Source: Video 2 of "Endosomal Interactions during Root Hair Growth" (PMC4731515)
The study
The authors film fluorescently tagged early and late endosomes in living root hairs of Arabidopsis thaliana seedlings by spinning disc microscopy, at different stages of root hair development, and use particle tracking and kymographs to measure where the endosomes are and how they move.

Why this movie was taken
It is part of the description of late endosome movement in growing root hairs. The seedling expresses GFP-2xFYVE, which binds the lipid PI-3P, mainly in late endosome membranes, so late endosomes appear as bright spots (greyscale). No drug treatment is mentioned. There is one panel, showing one root hair lengthwise with its closed end at the bottom. The matching figure is a maximum projection of three planes 3 µm apart; the movie is probably the same, but this is not stated. The printed clock runs from 0.0 to 115.1 s over 500 frames, about 0.23 s apart. No scale bar is visible in the two frames seen; acquisition was at 0.26 µm per pixel, but the file may have been rescaled.

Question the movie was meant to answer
How do individual late endosomes move in a growing root hair, in path and in speed over time?

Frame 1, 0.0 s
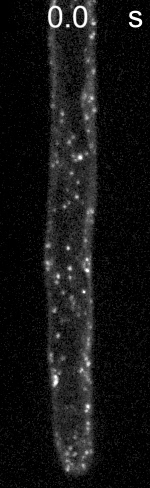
A root hair is a single epidermal cell that elongates only at its dome, where secretory vesicles deliver membrane and wall material while endocytosis retrieves the surplus. Late endosomes, or multivesicular bodies, sort internalised and newly made proteins, sending many to the vacuole for degradation. Their membranes carry PI-3P, which GFP-2xFYVE binds, so each spot is one late endosome or an unresolved group. In plant cells, myosin XI motors and the streaming they drive generally carry such organelles along actin cables, which run lengthwise down the shank and give way to finer actin near a growing tip. The movie will test whether individual endosomes travel steadily, pause, reverse or wander.

At the start, dozens of separate late endosomes occupy the whole hair. Many line both flanks, in what is probably the thin cortical cytoplasm around a vacuole, since the faint haze, likely unbound cytosolic reporter, is stronger there than in the darker core. Others lie across the mid-shank, in cortical cytoplasm above or below the vacuole or in strands crossing it. A small group sits inside the dome, so late endosomes reach the apex without filling it. One larger, brighter body on a flank behind the tip may be a cluster. Neither movement nor growth can be judged yet.

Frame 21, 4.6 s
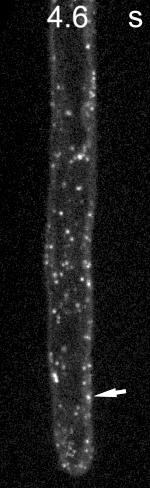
The late endosomes are already sorted into opposing lanes. In the upper shank nearly all that move on the arrow-side flank run tipward, while those in the core and on the opposite flank run almost only baseward, as expected from actin cables of opposite polarity or from counter-streaming cytoplasm. Near the tip they are instead moved individually. The endosome marked by the arrow, in the cytoplasm along one flank, moves away from the dome toward the hair base, covering only about a quarter of the hair's width. It creeps until about 1.6 s, advances more quickly until 3.9 s, then stalls. A neighbour slightly deeper in the same flank goes the same way several times faster, while another nearby hardly moves from about 2.3 s. Such differences probably reflect myosin XI engaging and releasing actin, or tethering to other membranes, though uneven local streaming could contribute.

The large body on the opposite flank stays in place but bends and lengthens, supporting the cluster reading: probably several endosomes jostling while tethered. The dome keeps its small group, and the tip does not measurably advance, as expected over less than five seconds even in a growing hair.

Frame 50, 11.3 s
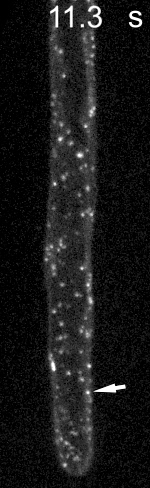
The late endosomes alternate between being held and being carried, and the switch happens organelle by organelle. The arrowed endosome only jitters in place until about 9.0 s, then resumes creeping toward the hair base, covering roughly a tenth of the hair's width by 11.3 s. Another on the same flank, slightly nearer the base, does not move at all. Yet from about 7.8 s one endosome slightly deeper in that flank and another in mid-shank both run baseward, each steadily covering about three-quarters of the hair's width. Such sustained, similar speeds beside stationary neighbours suggest myosin XI runs on actin cables, or streaming lanes that held endosomes escape by tethering.

The large body now also slides baseward, mainly after 7 s, while straightening along its flank, so its tethering, if any, was temporary. Its lobes travel together, probably linked or sharing one cable. The tip shows no measurable advance.

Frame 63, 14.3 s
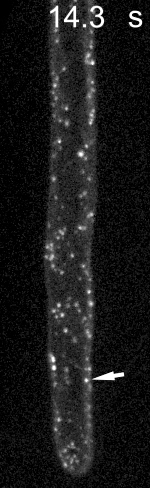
The arrowed late endosome is in a longer carried phase, creeping toward the hair base for the whole interval with only a brief slowing near 13 s, and covering roughly a quarter of the hair's width. It closes on a cortical neighbour that barely shifts, so an even stream through this flank cannot explain its motion; slow or intermittent myosin XI pulling probably can.

Two mid-shank endosomes also run baseward, each about one hair width, but one speeds up as the other slows, again pointing to separate attachments or locally different flow. Around 13 s, several endosomes line up obliquely from flank to flank farther up the shank, suggesting a shared actin cable or cytoplasmic strand.

The large body has stopped sliding and now resolves into two bright lobes, strengthening the cluster reading. Behind the dome, the core empties in two directions: some endosomes run baseward, while others drift tipward and join those inside the dome, which form a denser group. The apical crowd is therefore partly built by transport along the core. The tip shows no measurable advance.

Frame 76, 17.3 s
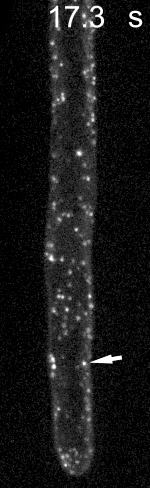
The late endosomes still travel in both directions at once, as expected if actin tracks of different polarity coexist, though opposing streaming lanes could also contribute. Farther up the shank, one near the arrow-side flank slips past the bright, stationary spot there and runs toward the dome for about 0.7 hair widths. Along the opposite flank, another moves baseward. Near the arrow, a fainter cortical neighbour, held until now, starts to drift tipward as the marked endosome overtakes it on its inner side at about 15.7 s.

The arrowed endosome never stops. It covers about 0.4 hair widths baseward, roughly doubling its speed until 16.4 s and then slowing. A mid-shank endosome instead slows from about 15.7 s, so their speeds are set locally, probably by myosin XI attachment or drag. A faint pair behind the dome travels baseward together for over one hair width, leaving the core sparser. The paired large body stays fixed. The apical group rearranges without dispersing, and the tip shows no measurable advance.

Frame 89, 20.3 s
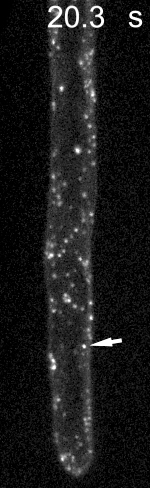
The arrow-side flank still carries both directions of traffic past held endosomes, which favours local attachment over uniform streaming. The arrowed endosome moves baseward for the whole interval, covering about 0.4 hair widths and roughly doubling its speed after 18.9 s. Nearer the cell edge, two brighter cortical endosomes creep tipward by about 0.15 and 0.25 hair widths, while a fainter pair between them and the arrowed one stays put. Oppositely oriented actin filaments could explain this within such a thin layer; adjacent counter-flowing lanes remain possible.

In mid-shank, endosomes trailing a slower, bright one travel baseward, catch it by about 18.9 s and remain bunched. This may be queuing on a shared track or docking. Its members still resolve separately, so there is no evidence of fusion, and some overlap may come from projection. Another pair just ahead runs on baseward, leaving the bunch behind.

The large body stays anchored, the apical group persists but rearranges, and the tip shows no measurable advance.

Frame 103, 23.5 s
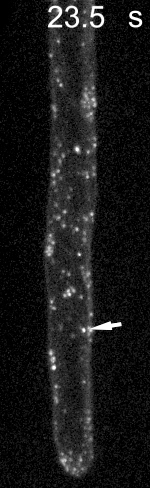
Late endosomes in the upper shank now also travel as a crowd, so bulk flow probably adds to individual transport. Along the arrow-side flank, many drift toward the dome; those at the rear cover more than half a hair width and outpace those in front, so a straggling file packs into a dense patch. This is probably cytoplasm streaming tipward and piling up, though tethering could also slow the leaders.

Near the arrow, individual control still dominates. The marked endosome moves baseward, nearly stalls from 21.5 to 22.4 s, then runs faster, about 0.4 hair widths overall. Two brighter cortical neighbours move tipward by roughly a quarter width, and the nearer draws level with it by 23.5 s, reaching the faint pair that had stayed put.

The mid-shank bunch creeps baseward and rearranges as a trailing endosome joins by 22.4 s; its members remain distinct. The anchored large body now shows three lobes, supporting a cluster. The tip does not measurably advance.

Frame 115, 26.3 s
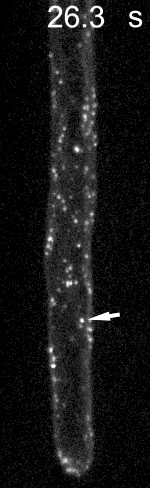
Late endosomes on the same route move at very different speeds, which points to local control by motor attachment or drag. The arrowed endosome creeps baseward throughout, by about a quarter of the hair's width. A fainter one starting nearer the tip runs baseward along the same line for well over one hair width, closing up just behind it by 26.3 s. Meanwhile a brighter cortical neighbour outside them drifts tipward, so opposing traffic persists across this thin layer.

The mid-shank bunch splits. One member pulls away baseward between 24.0 and 24.9 s, catches an endosome ahead and then nearly stalls beside it, while the rest creep on and another endosome draws alongside. The bunch was therefore a reversible association, probably queuing or brief tethering, not fusion.

In the upper shank, the packed patch stretches tipward into a looser file, so the crowding was temporary. The apical group now mostly lines the dome's edge, perhaps partly a focal effect; the tip does not measurably advance.

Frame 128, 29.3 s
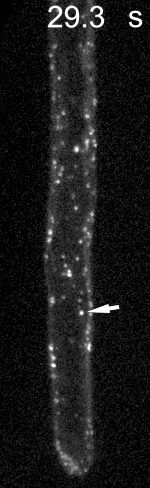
Late endosomes can meet on one route and pass each other, so those contacts need not end in queuing or fusion. The arrowed endosome creeps steadily baseward by about 0.2 hair widths, while its fainter follower draws level at about 26.8 s, slips past on the inner side and leads by roughly 0.3 widths at 29.3 s. Parallel actin filaments or loosely bundled tracks probably allow this. Outside them, a cortical pair moves tipward by about half a width, so the counter-traffic persists.

The mid-shank bunch sheds another member, which runs baseward, fastest before 27.2 s, while the brightest two creep on in close contact. The large body also loosens: its main lobes slide slightly baseward as its tipward member separates, supporting a reversible cluster.

In the dome, discrete endosomes give way to a hazier signal extending inward, probably through local cytoplasmic rearrangement or endosomes leaving focus; increased PI-3P cannot be inferred. The tip shows no measurable advance.

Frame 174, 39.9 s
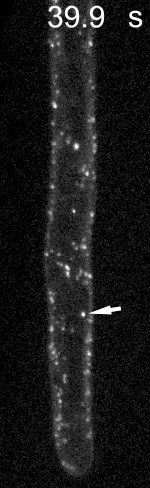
The dome is now exporting late endosomes as a group, which points to bulk streaming, or many endosomes using one bundle of actin cables at once. The apical crowd loosens from about 30 s, then advances baseward along the flank opposite the arrow, where tracked members cover 0.7–0.85 hair widths in five to nine seconds. At the same time the lower arrow-side flank, which carried mixed traffic, turns almost wholly tipward, so the opposing lanes of the upper shank now extend to the tip. Only a sparse cap remains there by 39.9 s; focal drift does not readily explain the emerging file. As it reaches the large body, that cluster spreads into separate spots, probably as flow or motors overcome its tethering.

The arrowed endosome instead reverses: it edges baseward until 31.2 s, creeps tipward by about 0.1 hair widths until 36.5 s, then edges back. Switching motors or tracks, or slack in a tether, could explain this.

The mid-shank bunch stops creeping and unfolds in place, while faint endosomes arriving from the tip side gather beside it, perhaps at a shared strand. The tip shows no measurable advance.

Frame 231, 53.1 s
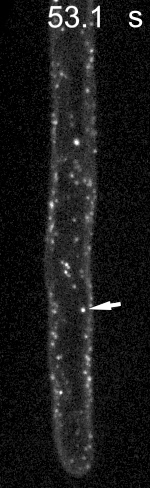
Late endosomes now move along a loop that reaches the tip: tipward on the arrow-side flank and baseward on the opposite flank, with hardly any exceptions, suggesting cytoplasm circulating around the apex. Between 46.6 and 50.8 s, a cortical trio just tipward of the arrow appears to shift toward the dome by about 0.4 hair widths. Opposite it, an elongated endosome, probably an unresolved pair, runs baseward by about 1.2 widths between 39.9 and 44.3 s. Endosomes collect where the arrow-side flank meets the dome and then inside it, while the old apical cap disappears, so the apex probably exchanges its endosomes with the shank. Circulation and reverse-fountain streaming, with turnarounds on looping subapical actin bundles, are both described in Arabidopsis root hairs (PMC3953408), so the loop alone does not establish the growth stage.

Some endosomes resist this traffic. The mid-shank bunch stays put as most neighbours clear away, consistent with tethering. A bright upper-shank endosome slides baseward by roughly 0.15 widths until about 46 s, then nearly stops. The arrowed one nearly stalls, then creeps baseward, mainly after 50.8 s. The tip shows no measurable advance.

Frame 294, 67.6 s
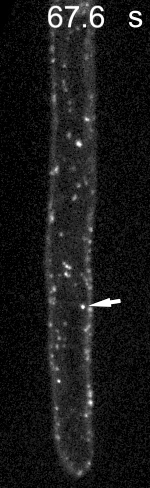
The late endosomes still travel around the loop, but each at its own pace, so circulation probably combines with local attachment. Along the flank opposite the arrow, what appears to be one endosome runs baseward by about one hair width between 55.4 and 65.1 s, fastest from 57.9 to 60.5 s. A brighter one behind it, nearer the dome, creeps the same way by only about 0.3 widths, at a nearly even pace, as expected from weak pulling or drag.

On the arrow side, two cortical endosomes move tipward from 60.5 s, the rear one gaining on the leader. Beyond them, endosomes that had gathered at that side of the dome now reach its very end, supporting delivery from this flank to the apex.

The arrowed endosome edges baseward by less than 0.1 widths, mostly before 60.5 s, then nearly stalls. The mid-shank bunch rearranges in place and the bright upper-shank endosome barely drifts, so whatever holds them outlasts passing traffic. The tip shows no measurable advance.

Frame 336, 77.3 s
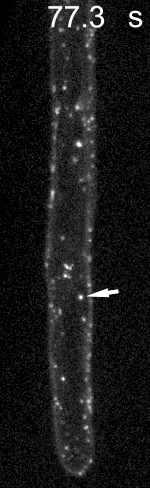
A mass of cytoplasm sweeps down the upper shank behind a rounded front studded with late endosomes, a clear sign of bulk streaming. From about 72.5 s, these endosomes and the patch of stronger haze behind them, probably cytosolic reporter, travel tipward together on the arrow side by about 1.5 hair widths, slowing after 75.7 s. Earlier endosome crowds descended the same flank, so such masses probably pass repeatedly. The bright upper-shank endosome ahead of them does not move, nor does the mid-shank bunch, beyond slight rearrangement, so local anchoring still withstands the flow.

Near the tip, what appears to be one endosome enters the dome from the arrow-side flank, then after 74.1 s crosses inside the apex and edges baseward. This U-turn, short of the very end, strengthens the case for a loop around the tip.

The arrowed endosome holds until 69.2 s, then creeps baseward by about 0.25 widths. A neighbour behind it keeps a similar pace, both slowing near 73 s, perhaps sharing a track or slow lane. The bright endosome on the opposite flank, creeping before, nearly stalls. The tip shows no measurable advance.

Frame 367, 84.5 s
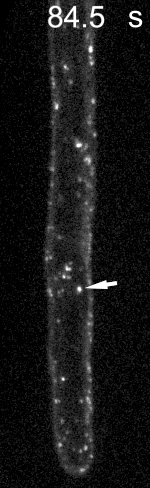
The arrowed late endosome is caught by a follower, and this time the contact ends with one unresolved, enlarged spot. The arrowed one creeps baseward by about 0.2 hair widths, mostly after 79.6 s, with a pause near 82–83 s. The neighbour behind it covers about 0.7 widths, slowing once close, then touches it by 83.3 s; by 84.5 s the two are indistinguishable. Their differing speeds argue against one shared slow lane. Docking, fusion or overlap in projection all remain possible, and whether they separate again will help decide.

The loop traffic persists. An endosome on the opposite flank runs baseward by about two widths, fastest from roughly 80.8 to 83.3 s, while the upper-shank crowd resumes moving tipward, mainly after 79.6 s. Its members slide past the bright upper-shank endosome, which does not move, strengthening the case for tethering. The mid-shank bunch also holds, as a small group on the opposite flank creeps baseward to lie near it. The tip shows no measurable advance.

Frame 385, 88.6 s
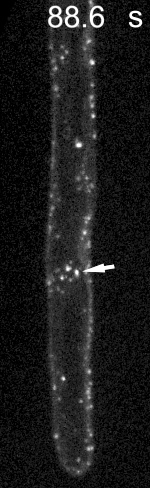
The two late endosomes that met at the arrow now move as one, which favours docking or fusion over chance overlap. Their single spot is about a third brighter than the marked one was alone, and stays unresolved while it moves baseward by about 0.4 hair widths, almost stalling between 85.1 and 86.5 s, then accelerating until it draws alongside the mid-shank bunch. It stays slightly elongated along its path, so a docked pair remains possible. Renewed myosin XI pulling could explain the run. Streaming in the adjacent flank is an unlikely cause, because cortical endosomes there move tipward past it.

That tipward traffic comes with the cytosolic haze in the upper shank, and some endosomes there appear to advance by more than one width. The bright upper-shank endosome stays fixed as they pass, and the mid-shank bunch holds.

Nearer the dome, the arrow-side lane falters. A cortical group behind the tip, previously parked, begins to edge baseward, and an endosome leaves the dome's shoulder the same way, so circulation into the apex from this side is probably stopping or turning round. The dome becomes sparser, and the tip shows no measurable advance.

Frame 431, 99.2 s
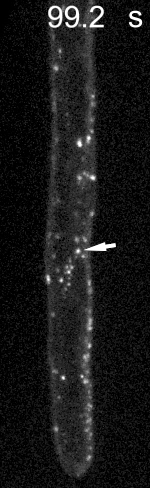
Late endosomes near the tip reverse lanes. Along the arrow-side flank behind the dome, where traffic had been tipward, they now run mostly baseward: a cortical group parked there moves off toward the base, and others leave the dome's shoulder and climb by roughly half a hair width. Export along the opposite flank meanwhile ceases. The apex becomes sparse because its endosomes leave by this new route, filling the arrow-side flank with a file. Tipward traffic from farther up meets it, so actin tracks of both polarities, or thin counter-flowing layers, probably share this cortex. A switch in streaming direction or in the cables engaged could explain the change.

The arrowed endosome, still one joined spot, advances baseward in steps by about half a hair width, quickly until 90.5 s, with pauses until 92.1 s and near 97 s, as expected if motor attachment or drag fluctuates. Smaller endosomes briefly blur into it near 97.4 s.

The mid-shank bunch opens into a string, supporting reversible clustering, while two endosomes on the opposite flank close up by 97.4 s. Endosomes arriving in the upper shank collect near the still-fixed bright one. The tip shows no measurable advance.

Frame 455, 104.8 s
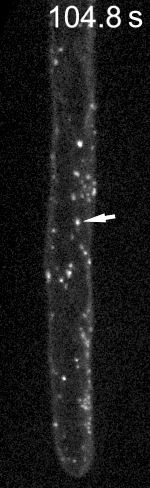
The arrowed late endosome, still one joined spot, makes its longest uninterrupted run so far. It moves baseward by about 0.6 hair widths, gathering speed until 103.8 s and then slowing, consistent with steadier myosin XI pulling or less drag. It elongates briefly at times but does not separate, so lasting docking or fusion remains the best explanation. A fainter endosome ahead runs the same way, covers about 0.9 widths and pulls away.

Cortical endosomes move tipward past both, supporting separate tracks or adjoining counter-flowing lanes. Farther up the shank, endosomes slip past the still-fixed bright one and crowd around the group ahead, whose brightest edge member slides tipward by about 0.3 widths, mainly after 102.9 s.

The mid-shank bunch tightens again. Along the lower arrow-side flank, two streams now pass each other: a wave from farther up runs tipward, one member covering more than a full hair width, while endosomes from near the tip keep running baseward on the same flank, some as far. They pack into a patch behind the dome where they meet. One endosome leaves the flank's inner side and enters the apex, so some delivery continues. The tip shows no measurable advance.

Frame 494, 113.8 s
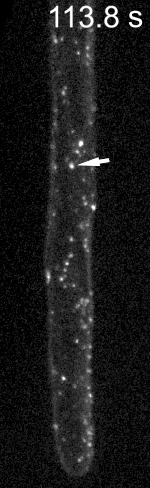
The arrowed late endosome now makes its longest run, so its carrier, probably myosin XI on a lengthwise actin cable, stays engaged for the full nine seconds. It moves baseward by about 1.25 hair widths, speeding up until 110.8 s and then slowing slightly, while remaining one spot, which still favours docking or fusion.

On the way, it passes the crowd that lay ahead, which sorts into two streams. Its edge members slide tipward, the brightest mostly before 109.4 s, while another inner endosome appears to run baseward past the still-fixed bright endosome. The crowd was thus probably where opposing tracks or lanes overlapped.

At the tip, several endosomes run into the dome just inside the arrow-side flank, turn at about 110 s short of the very end, and climb back along the same flank's cortex. This tighter turnaround on one side resembles the looping subapical actin tracks known to turn mitochondria in these cells (PMC3953408).

The mid-shank bunch reopens into a string, and a patch forms along the flank below it. The tip shows no measurable advance; repeated across intervals, this suggests very slow or halted growth.

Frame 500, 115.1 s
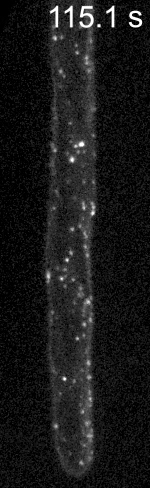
The late endosomes end the movie still being moved and sorted one by one. The marked endosome keeps creeping baseward, by about 0.15 hair widths at a nearly even pace, toward the bright upper-shank endosome, which stays fixed. Farther toward the base, another pair runs the same way by about 0.4 widths, roughly three times faster, so motor engagement or drag still differs locally.

The brightest cortical body on the arrow-side flank, treated earlier as one endosome, now stretches and resolves by about 114.5 s into at least two. The leading one moves tipward by about 0.15 widths, showing that a single spot can hide a separable cluster. The marked spot has stayed single for about 30 s since its meeting, which favours stable docking or fusion without proving either.

The mid-shank string and nearby flank patch loosen slightly, and the tip shows no advance. Overall, these endosomes creep, pause, run and occasionally reverse, within opposing traffic that probably combines myosin XI transport, streaming and tethering.

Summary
In root hairs, late endosomes sort proteins, sending many to the vacuole. They are generally moved by myosin XI along actin and by cytoplasmic streaming. Here GFP-2xFYVE, bound to PI-3P, shows them spread through the hair. From the start the upper shank carries opposing lanes, tipward on the arrow side and baseward in the core and on the opposite flank. Near the tip, traffic is mixed at first, and endosomes drift into the dome until about 25 s. From about 30 s the apical group leaves along the opposite flank while the arrow-side flank runs tipward, so a loop reaches the tip. After about 85 s this reverses locally: export along the opposite flank stops, arrow-side endosomes near the tip run baseward, and by 110 s others turn round within the dome on that side. Endosome crowds and cytoplasmic haze sweep tipward repeatedly, so bulk streaming probably adds to motor transport. A mid-shank bunch opens and re-forms, while a bright upper-shank endosome, after drifting baseward until about 46 s, stays nearly fixed as others pass. The arrowed endosome meets a follower at 83–84 s, and the joined spot makes its longest baseward run at 105–114 s. The tip never measurably advances.

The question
The movie answers partly. Individual late endosomes follow mostly lengthwise paths in both directions, with reversals and U-turns inside the dome, and their speed is uneven. The arrowed endosome stalls, runs (about 1.6 hair widths from 11 to 27 s), briefly reverses (31–36 s), creeps for almost 50 s, then runs again (about 2.5 widths from 88.6 to 115.1 s). These two runs have similar mean speeds, about 0.1 widths per second. Absolute speeds are uncertain because file scaling is unknown. Crowding and probable projection confuse some identities and hide depth. The tip shifts by less than 0.03 hair widths over the movie. Wild-type growth averaging about 1.3 µm per minute (PMC3792037) would give roughly a fifth of a width if the file keeps its acquisition scale, so this hair was probably paused or had stopped.

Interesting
First, the arrowed endosome and its follower stay a single, brighter spot for about 30 s. I am moderately sure of lasting association, but docking and fusion look alike here. The later run need not follow from the meeting, since the endosome ran as fast before it. Photoconverting one endosome and imaging the pair in three dimensions would test content or membrane mixing; myosin XI mutants would test the motor.

Second, some late endosomes hold position within passing traffic, notably the upper-shank one. They may be anchored to the vacuole, ER or actin. Retention is clear, its basis unknown. Co-imaging those structures, with latrunculin to remove actin, would help.

Third, circulation near the tip switches: the apical group leaves by one flank at 30–40 s, and from about 85 s by the other. Endosomal exchange at the apex may depend on which actin cables or streams reach the dome, perhaps during a growth pause. I am fairly sure of the directions, less of the cause. Longer volumetric movies with simultaneous growth and actin measurements would test this.

